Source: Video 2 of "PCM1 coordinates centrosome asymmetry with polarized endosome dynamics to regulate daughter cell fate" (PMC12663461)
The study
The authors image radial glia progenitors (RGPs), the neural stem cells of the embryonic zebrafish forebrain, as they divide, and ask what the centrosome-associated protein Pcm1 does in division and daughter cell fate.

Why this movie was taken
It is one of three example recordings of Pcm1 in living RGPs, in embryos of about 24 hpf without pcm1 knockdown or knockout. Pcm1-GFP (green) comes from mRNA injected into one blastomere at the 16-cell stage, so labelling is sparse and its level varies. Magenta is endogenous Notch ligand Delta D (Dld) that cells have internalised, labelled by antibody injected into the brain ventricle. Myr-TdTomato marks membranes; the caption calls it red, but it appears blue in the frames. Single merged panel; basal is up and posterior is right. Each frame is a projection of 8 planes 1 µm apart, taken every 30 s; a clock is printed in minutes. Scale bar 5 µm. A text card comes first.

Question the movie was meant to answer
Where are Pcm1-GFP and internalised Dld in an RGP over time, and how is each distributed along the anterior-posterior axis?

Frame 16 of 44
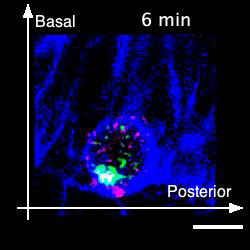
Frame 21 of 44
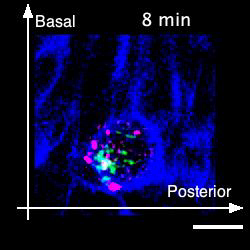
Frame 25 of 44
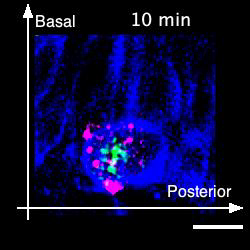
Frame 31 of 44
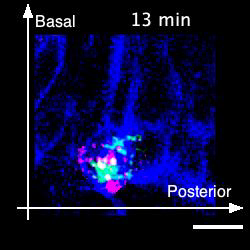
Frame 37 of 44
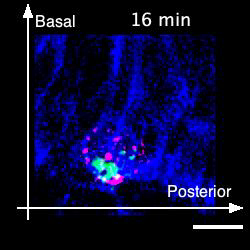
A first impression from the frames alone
Pcm1 moves inward to the division plane as the cell elongates, then returns to one daughter. Frames show: Pcm1 is an arc on the anterior side in frame 24, clumps nearer the centre in frames 25-26, a compact mass beside the forming membrane band in frame 28, and an anterior-apical mass again by frames 31-32. Known: spindle poles move outward in anaphase, so satellites riding with a pole should move the other way. Inference: at anaphase satellites may leave the pole for central-spindle microtubules and be sorted late, perhaps with Dld endosomes, which other work places on the central spindle. That would make the final Pcm1 asymmetry a product of late sorting and not only of pole inheritance.

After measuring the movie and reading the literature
Pcm1 visits the division plane before sorting
In one dividing zebrafish brain stem cell the main cluster of Pcm1 protein shifts about one micrometre towards the forming division plane and then goes back to the same side, a brief mid-cell stop that the source paper already proposes from fixed cells.

What cannot be tested comes first: no movie labels Pcm1 with a centrosome, microtubules or DNA. Whether satellites leave the pole, and what carries them, is therefore inferred.

Centriolar satellites, which contain Pcm1, often cluster near centrosomes. Poles move apart at anaphase, so satellites tied to a pole should move outward. In the main movie the largest Pcm1 mass instead moves inward, from x=108.8 px (frame 24) to 117.7 (frame 28), and back to 102.5 (frame 32) at 10 px per um. Its distance from the anterior membrane goes 2.9, 4.2, 2.9 um; Pcm1 within 1 um of the plane goes 14%, 51%, 16%. Landmarks move only about 0.1 um. The excursion is only just beyond chance: shuffled-step p is 0.025 for the mass and 0.052 for all pixels, and an earlier window reaches 0.65 um against 0.89 um here. The pool does not cross the plane.

The inward step is seen in 2 of 3 Pcm1-GFP cells. In Video 1 the pool starts anterior, is at the plane in frame 30 (89% within 1 um) and is 97% posterior by frame 34. Video 3, with scattered puncta, shows no central rise by a measure that does find Video 1. The return to the starting side is seen in 1 of 3.

Centrosomes separate outward in the control centrin movie, 6.5 to about 10 um. Against this, spots in the rescue movie come close again late, so a moving centrosome is a live rival.

The paper already has the main idea. Fixed anaphase cells show Pcm1 between the nuclei with gamma-tubulin at the outer poles, intense in 52 of 80, and Supplementary Fig. 7 puts over 40% of Pcm1 there. Its model sends Pcm1 to the central spindle at anaphase. It gives no live track; asked for one, the authors declined because these movies lack a centrosomal reference. The same two-step route is known for Sara endosomes in flies, and zebrafish spinal cord work forecasts their dispatch from the central spindle.

What remains is small: of two cells with an anterior pool, one ended anterior and one posterior, so the metaphase side may not fix the outcome. Late sorting as the cause of the final asymmetry is not shown by this movie. Space filling between nuclei would look the same as transport.

Side result: the supplement calls this cell symmetric; the movie card and my index (-0.64 to -0.83) say anterior.

Test needed: Pcm1-GFP with a centrosome label in 3D, counting how often metaphase side predicts the inheriting daughter.

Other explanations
(1) The anterior centrosome stays in the mass and itself moves: about 15%. For: unlabelled; in Video 7 the centrin spots do come close late (28 px apart at f40, 70 px at f28), so centrosomes can move inward after telophase. Against: that is late, while the Pcm1 shift is during elongation; control Video 4 and fixed gamma-tubulin stay outer; in Video 1 the mass crosses after the furrow forms. The return to the anterior-apical side may be re-gathering at the centrosome. (2) Tilt or out-of-plane rotation in projection: about 10%. For: no 3D data, 2 um wander before anaphase. Against: fixed landmarks, onset with elongation, Video 1. (3) Random wander: about 10%. For: p = 0.052 for all pixels and a 0.65 um excursion at f7. Against: p = 0.025 for the mass, repeat in Video 1. (4) Rival mechanism for the same shift: satellites fill the space between reforming nuclei without motor transport; not tested.

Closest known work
Nearest: PMC12663461 (source, opened in passages): pole to central zone to posterior daughter, from fixed cells plus telophase counts. Left as new: a time course in 2 cells, with opposite final sides from the same anterior start. PMC5467175 (opened in passages): fly Sara endosomes reach the central spindle, stay about 98 s, depart to pIIa; same two-step route, different cargo. PMC11006876 (opened in passages): zebrafish spinal cord precursors, Sara endosome dispatch forecast by central-spindle microtubule asymmetry; same late-sorting idea at the central spindle, different cargo and tissue. PMC9333452 (opened in passages): the PCM1 interactor CCDC66 is at poles, midzone, central spindle and midbody; no sorting of PCM1. PMC8650133 (review, opened in passages): satellites disappear in mitosis and reappear after it; differs, since Pcm1-GFP clusters persist here.

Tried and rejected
Drift (landmarks static to about 0.1 um in f24-32); threshold choice; duplicated frames. Random wander was tested and is only just disfavoured (p 0.025 and 0.052). A general midzone rise in all Pcm1-GFP cells was tested and rejected: Video 3 stays near 1.0 while the same measure finds Video 1. Automatic centroids in a check were contaminated by printed text and replaced. Frames with bad masks (Video 1 f37-38 in a check and f12-14, f16, f18; Video 3 after f27) are not used. Pcm1-Dld co-transport was not judged: channels are scanned in sequence and endosomes may move 1-2 um between them.

